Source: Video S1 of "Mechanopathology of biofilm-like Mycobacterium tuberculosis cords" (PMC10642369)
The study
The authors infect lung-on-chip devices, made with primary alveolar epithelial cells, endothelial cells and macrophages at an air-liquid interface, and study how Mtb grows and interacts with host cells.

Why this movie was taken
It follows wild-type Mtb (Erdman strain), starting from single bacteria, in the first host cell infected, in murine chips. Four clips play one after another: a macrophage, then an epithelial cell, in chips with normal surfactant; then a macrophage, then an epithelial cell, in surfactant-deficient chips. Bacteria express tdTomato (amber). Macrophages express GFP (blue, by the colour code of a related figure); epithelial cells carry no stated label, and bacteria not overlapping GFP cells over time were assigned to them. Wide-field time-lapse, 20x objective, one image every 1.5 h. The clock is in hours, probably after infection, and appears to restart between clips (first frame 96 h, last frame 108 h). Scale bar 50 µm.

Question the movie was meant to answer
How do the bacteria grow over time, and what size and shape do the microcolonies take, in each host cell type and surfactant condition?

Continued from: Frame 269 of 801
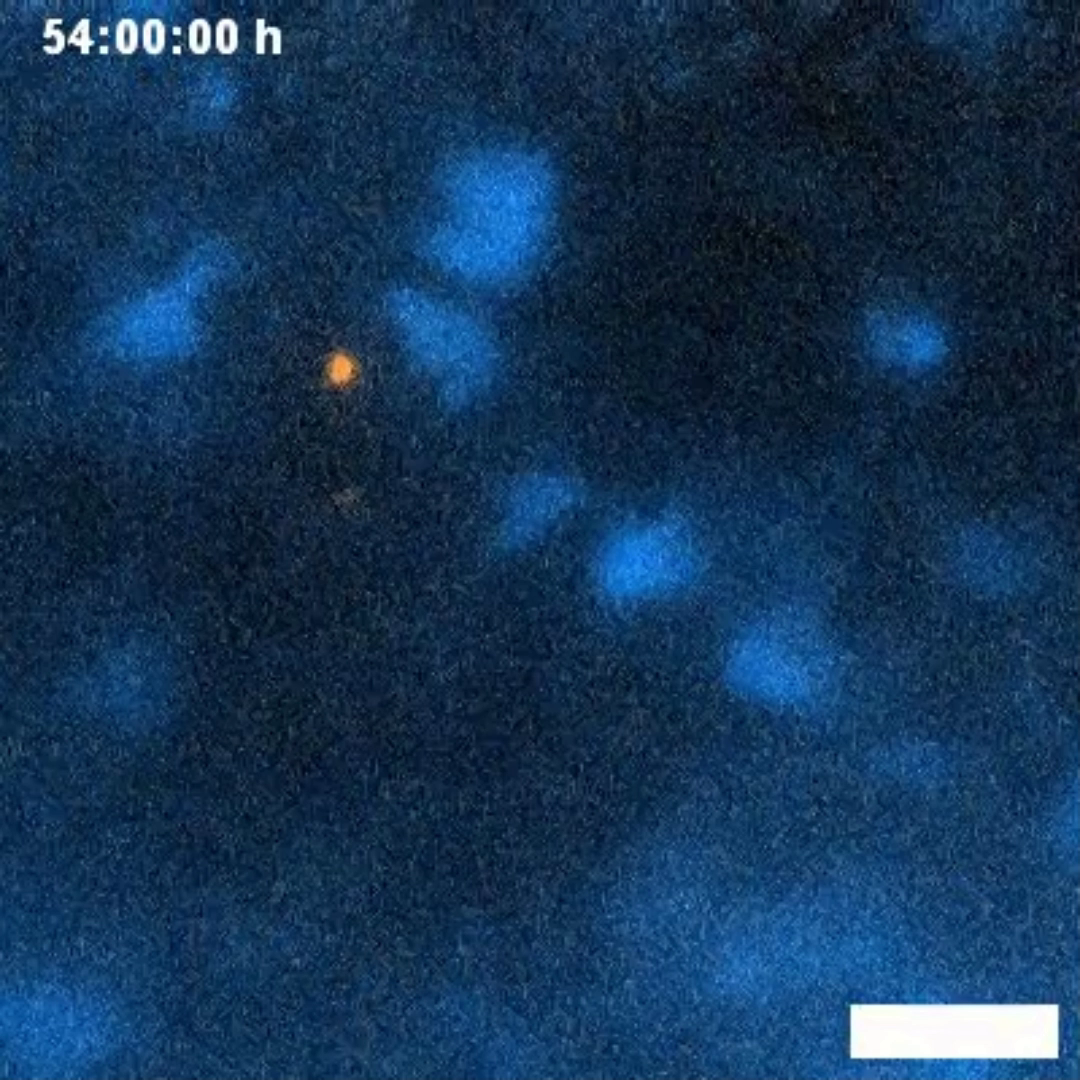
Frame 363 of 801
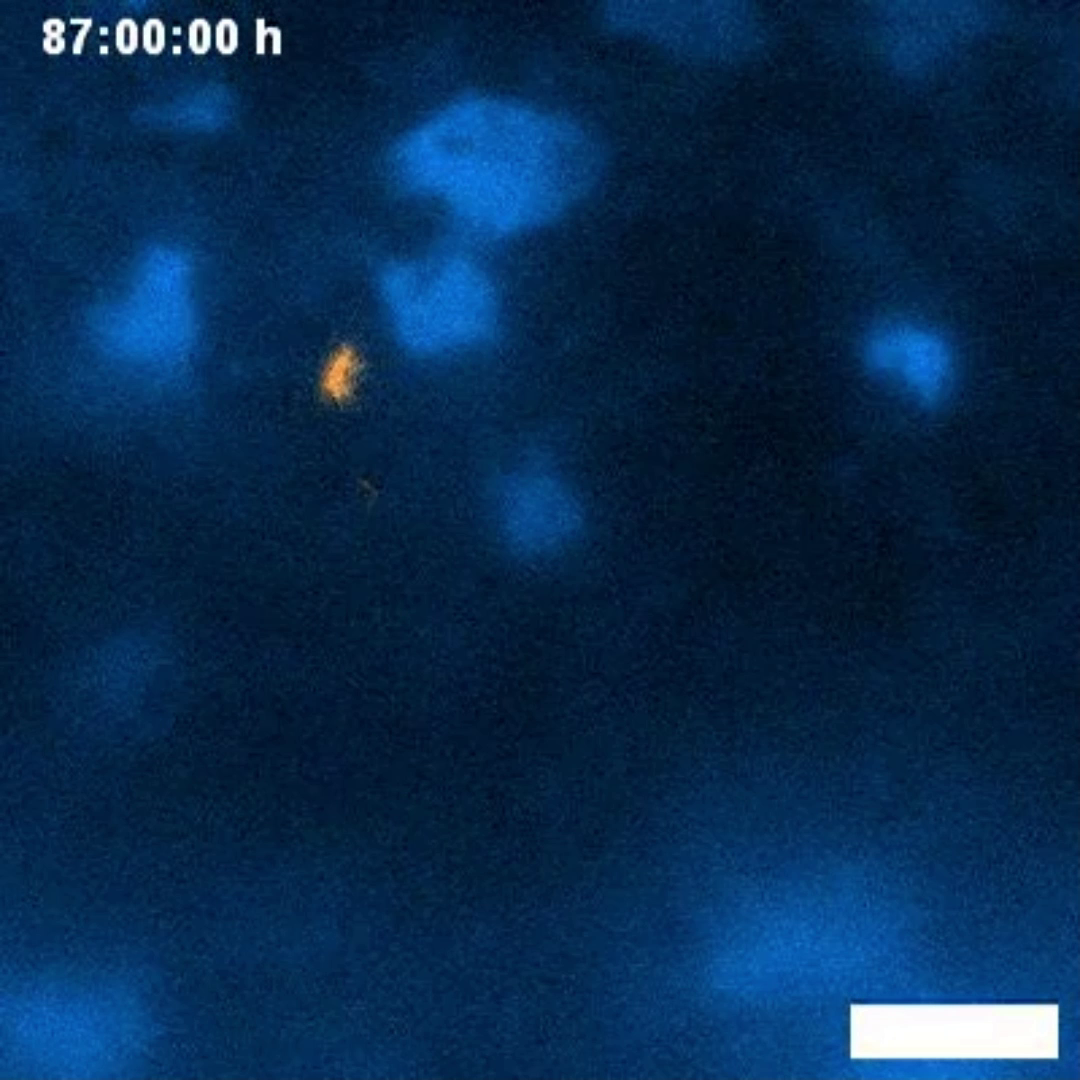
The bacteria are replicating slowly and their daughters remain together, in what is probably an unlabelled epithelial cell. The tdTomato focus, round and about 9 µm across at 54 h, becomes rod-like by about 76 h, then a thicker, slightly kinked bundle of roughly 14 µm at 87 h. Length rises about 1.5-fold and projected area about 1.8-fold in 33 h, slower than the macrophage infection's roughly 2.5-fold lengthening, though blur inflates the starting size and limits that comparison. An elongated shape without a macrophage around it hints that daughters' cohesion drives alignment, but a full cord is not yet evident.

The bundle stays put and never overlaps GFP while neighbouring macrophages reshape, strengthening the epithelial assignment; the nearest stays about 10 µm away and does not visibly engulf it. The faint second spot shows no clear growth.

Macrophages are more dynamic: the upper one touches its neighbour by 58.5 h, then curls around a dark gap and spreads. Two bright ones farther away disappear, one by 60 h and the other by 66 h after becoming lobed at 64.5 h, through migration, fragmentation or loss of focus. Neither carried visible bacteria.

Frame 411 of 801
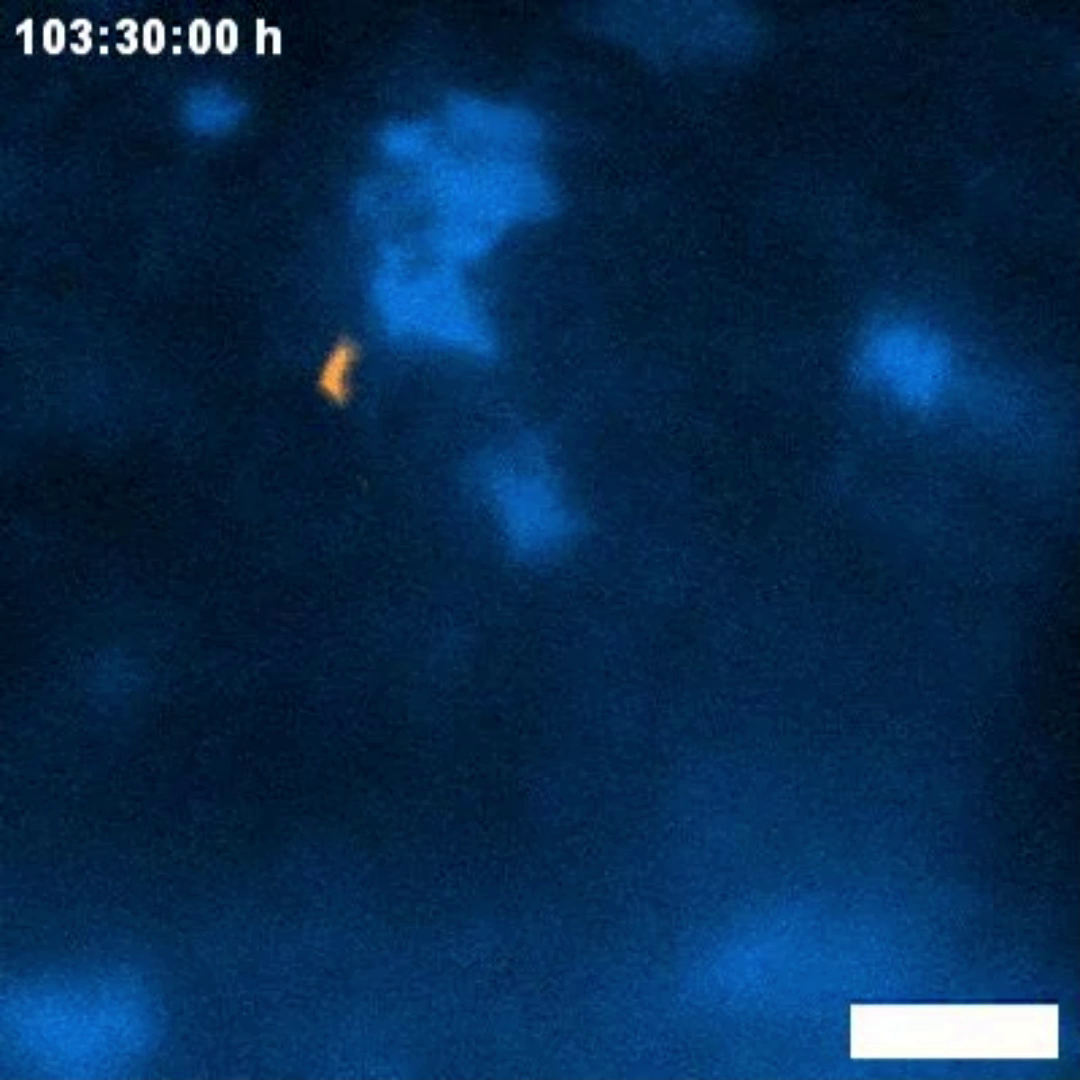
The bacteria persist as one cohesive bundle, but their growth is slight: about 14 µm long at 87 h and 15 to 16 µm by 102–103.5 h, with almost no gain in projected area, all within the uncertainty of blur. The tdTomato signal becomes more even and better defined, so daughters may be packing side by side; sharper focus could look the same. Division may also have slowed, and 16.5 h is probably less than one generation. The bundle keeps its position and its slight kink, as expected for bacteria held in or on a stationary epithelial cell.

The macrophages are still rearranging around it. The two nearest, which already touched along one side, close the dark gap between them by 91.5 h and stay broadly joined, perhaps overlapping. They approach from about 11 to 8 µm of the bacteria by 100.5 h, yet a GFP-free gap remains, further supporting an epithelial host. Another macrophage, on the bundle's other side, narrows at 90 h and is gone by 91.5 h, through death, departure or loss of focus; it carried no visible bacteria. The faint second tdTomato spot only flickers and shows no growth.

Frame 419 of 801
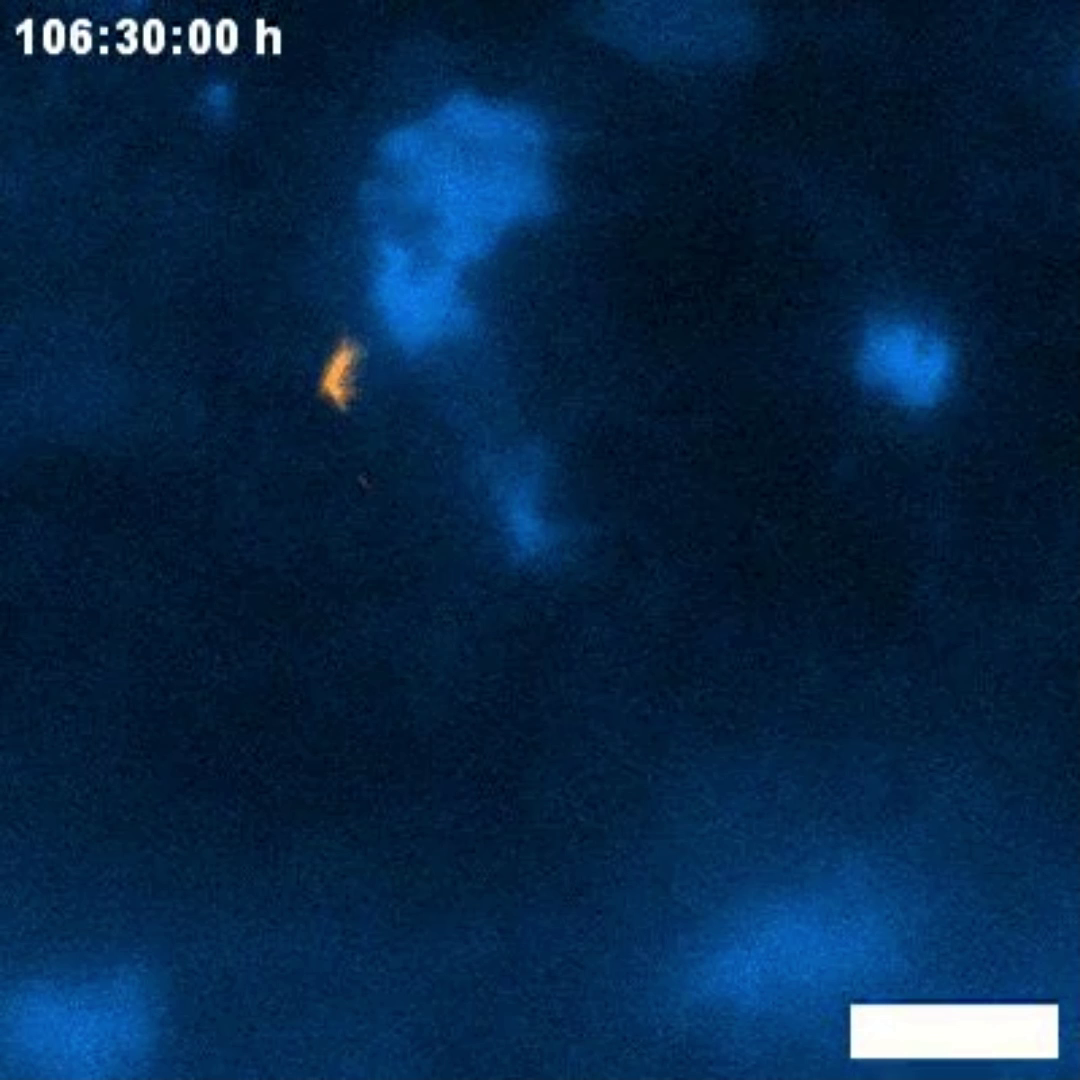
The bacteria remain one small, cohesive bundle, with no resolvable growth over these 3 h, as expected for an organism that divides about once a day. At 105 h their tdTomato spreads into a mottled disc nearly 50 µm across, but this is loss of focus and not a burst of replication or dispersal: the macrophages blur too, and by 106.5 h the bundle is again about 16 µm long, kinked, and in the same place. The regular spots seen at 105 h, up to about 40 µm apart, are probably pores in the chip membrane between epithelium and endothelium, not new cells.

The macrophages change faster than the bacteria. The lower of the joined pair has pulled in its corner away from the bundle, and the macrophage beyond it is thinner and dimmer, probably from retraction, though a slightly different focal plane could contribute. A GFP-free gap of about 8 µm still separates bundle from macrophage, so the epithelial assignment stands.

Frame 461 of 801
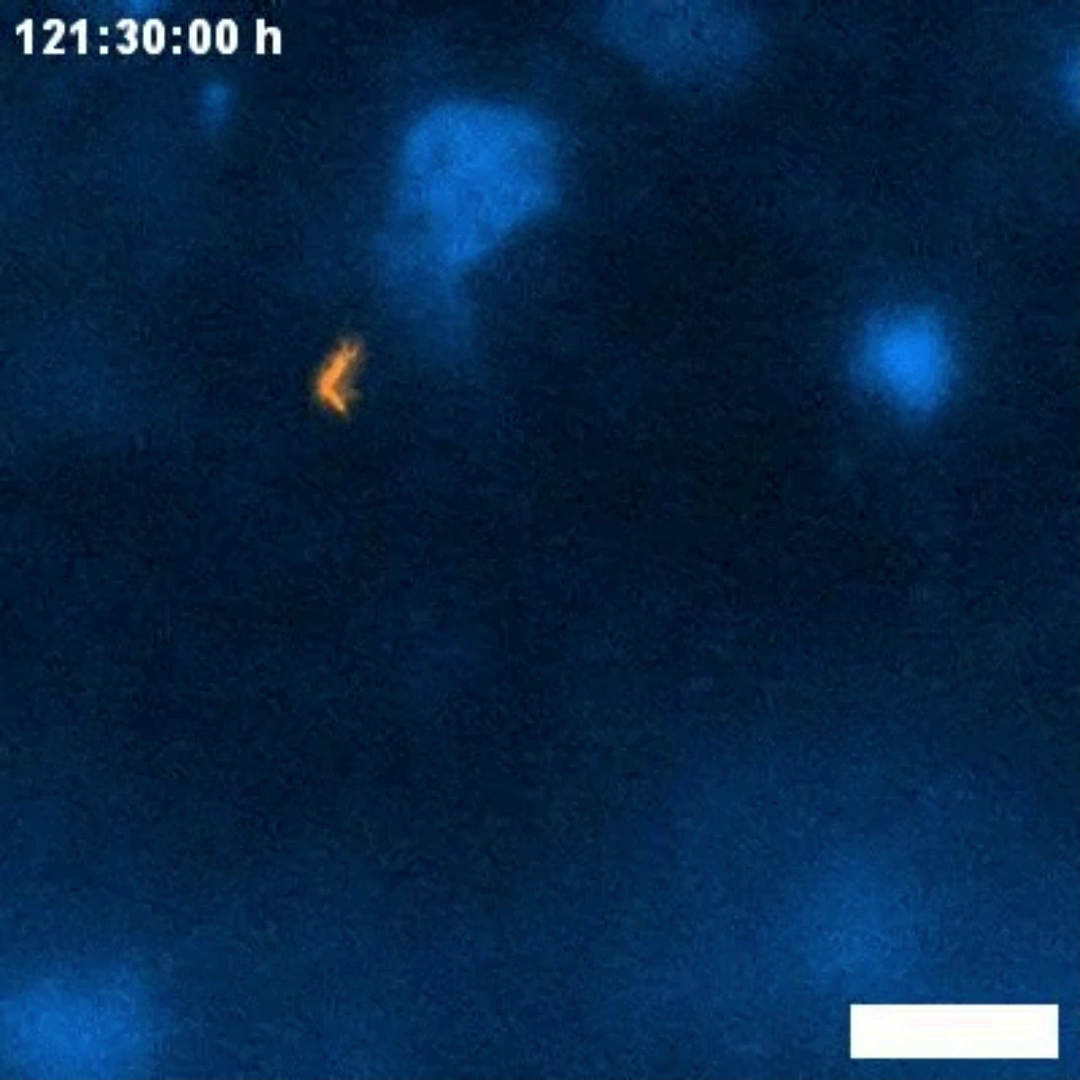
The bacteria are growing slowly, and their daughters stay bound together while the macrophages around them change. The tdTomato bundle measures about 16 µm at 106.5 h and 17 µm at 121.5 h, but its projected area rises by about a quarter, so some daughters are probably being added side by side. Its kink sharpens into a chevron, which could mean that adhering daughters buckle as they multiply, or that the host cell shifts them. The faint second spot fades by 118.5 h without having grown; it may have been background or a bacterium that did not replicate, as happens in a fraction of infections on such chips with normal surfactant (PMC7735758).

Between 106.5 and 108 h, the bright lower macrophage of the joined pair and the thin one beyond it both disappear. The bundle stays sharp, favouring departure or death over a large focus change, though cells at another height could still have blurred out. The remaining macrophage then shows a dim, diffuse extension toward the bacteria, without visible engulfment. The bundle's persistence without its closest macrophage further supports an epithelial host, though extracellular growth remains possible.

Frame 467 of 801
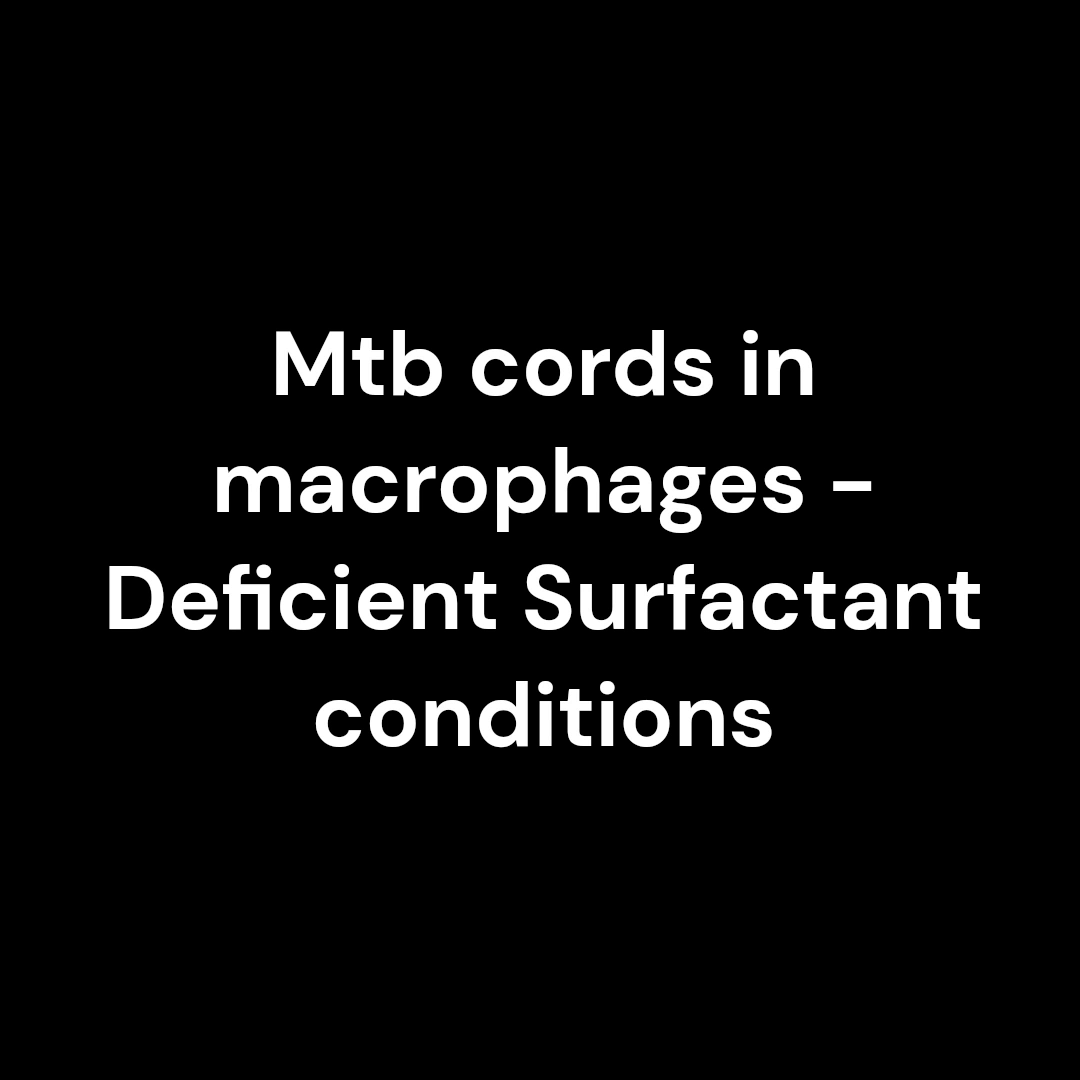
No new growth is shown: the epithelial clip ends at 121.5 h with the bacteria still a single chevron-shaped bundle, clear of macrophage GFP. Over 67.5 h it lengthened from about 9 to 17 µm. At matched elapsed time (49.5 h) it had reached about 15 µm, against about 30 µm from a similar start in the macrophage. Growth was therefore slower in this probable epithelial host, but one microcolony each cannot establish a host effect: on such chips with normal surfactant, Mtb on average grew faster in epithelial cells than in macrophages, with wide variation (PMC7735758), so this pair may be atypical. Daughters stayed together in both, so cohesion probably comes largely from the bacteria themselves.

The title card now returns to macrophages, with deficient surfactant. In other work, surfactant strips virulence-associated lipids and proteins from the Mtb surface, and surfactant loss in lung-on-chip infections speeds growth (PMC7735758). Faster enlargement is thus a reasonable expectation, still to be tested. "Cords" is again the authors' term.

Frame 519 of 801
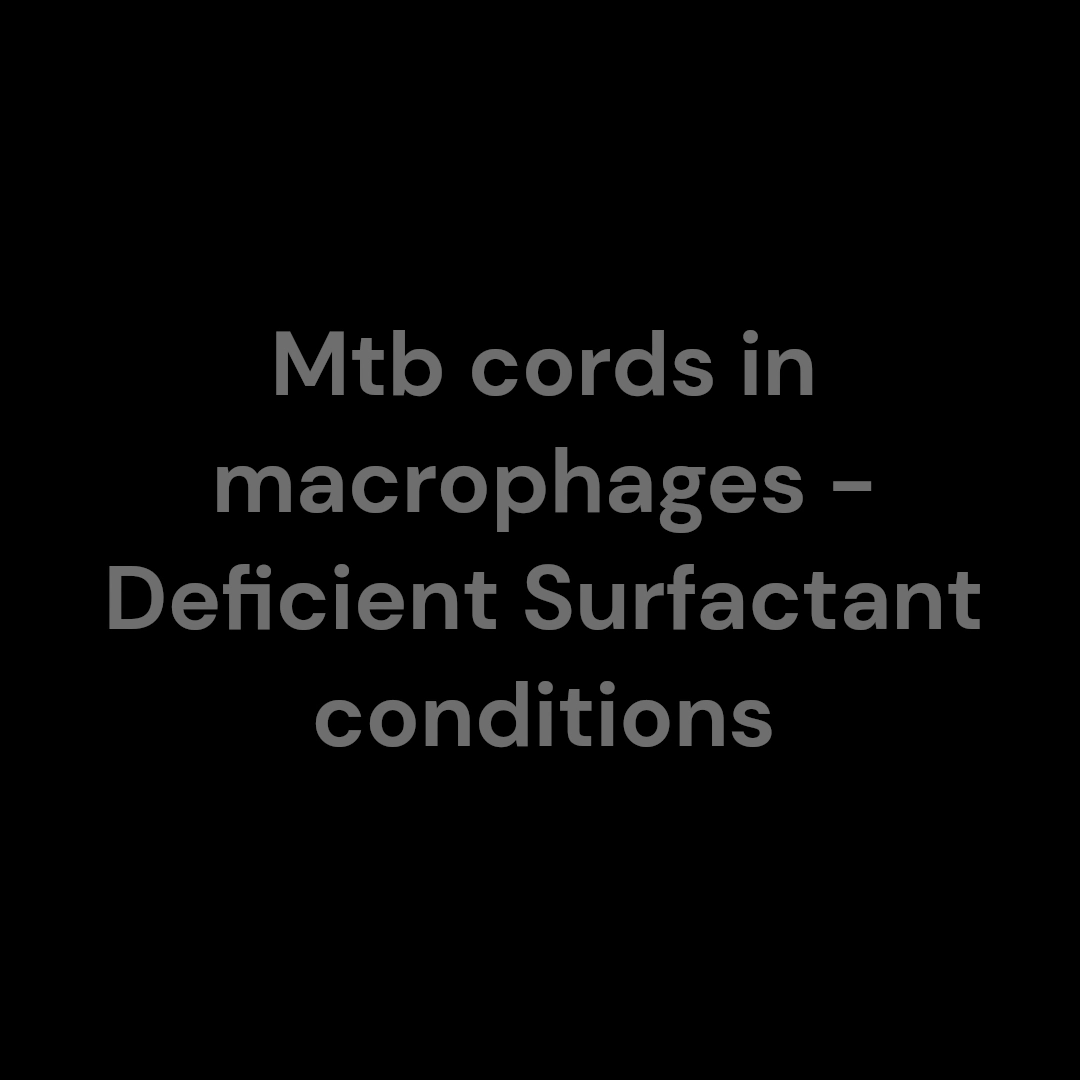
No bacteria or host cells can be followed here: the title card for macrophages in surfactant-deficient chips stays up and then fades, so the growth evidence is still the two normal-surfactant bundles.

The next host is again a macrophage, so its fair comparison is the first infection, which lengthened from about 9 to 30 µm over 49.5 h. Faster enlargement over matched hours would be consistent with surfactant normally restraining Mtb, whether by acting on the bacterial envelope or by changing how the macrophage takes up and handles the bacterium; this movie could not tell those apart. Surfactant-deficient epithelial cells may also differ in other ways, and one microcolony per condition cannot separate a surfactant effect from variation between bacteria. If the daughters again form an aligned bundle, cohesion would appear not to need normal surfactant.

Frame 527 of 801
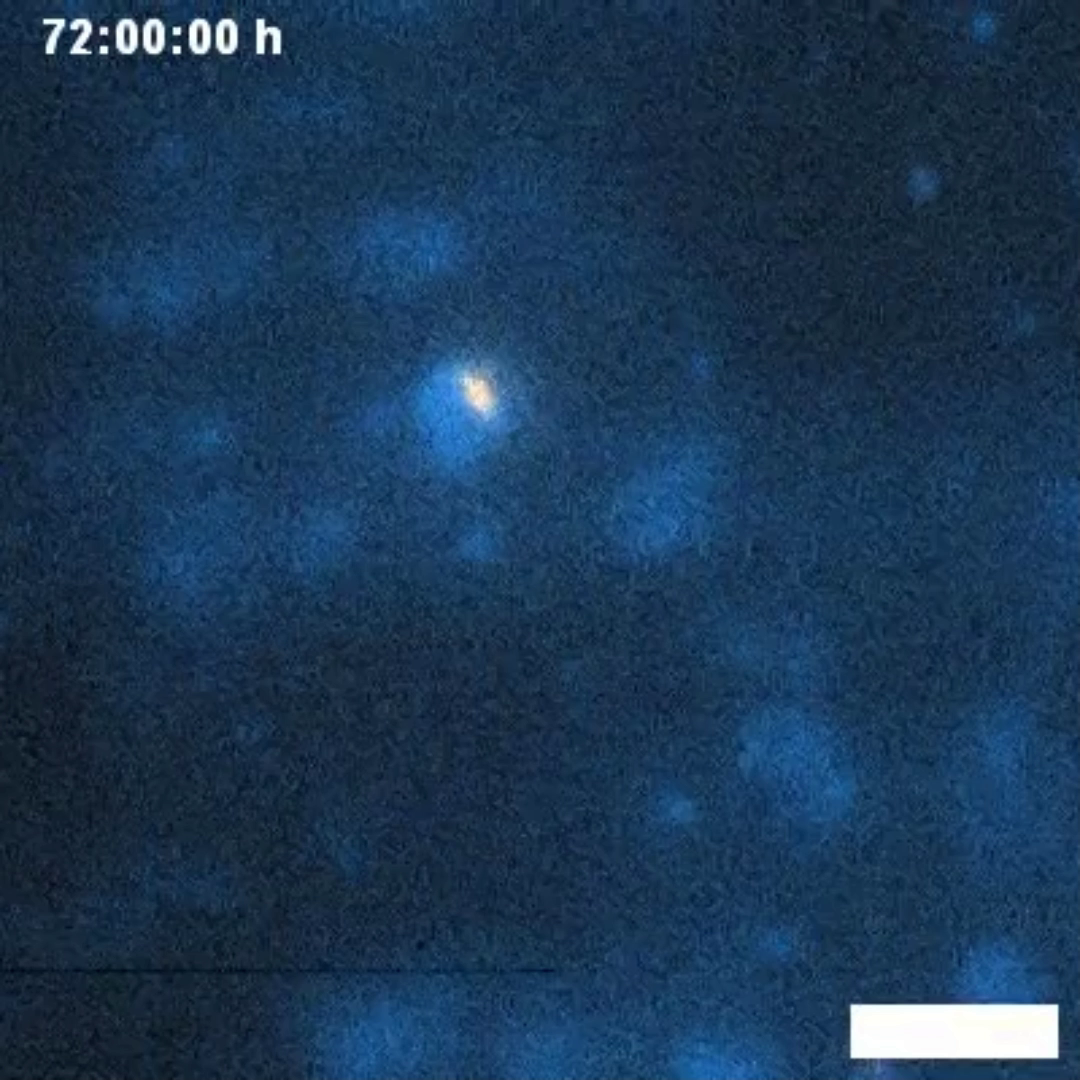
The third infection opens with the bacteria as one short, compact rod of tdTomato at 72 h, about 12 µm long and 5 µm wide, over the edge of a rounded GFP-positive macrophage about 25 µm across. The overlap supports a macrophage host, though one projected view cannot show that the bacteria are enclosed. The focus is long for one bacillus, even with blur, so it probably already holds a few aligned daughters.

It is slightly longer than the first macrophage's focus (about 9 µm) although seen 24 h earlier on the clock. That would fit faster growth without normal surfactant, but earlier uptake, a larger starting clump or brighter tdTomato would look the same, so only the growth rate from here is informative.

The host macrophage is intact and brighter than its neighbours, which are diffuse, probably because they lie at other heights, and carry no visible bacteria. Infection is again sparse, so later growth should be traceable to this focus.

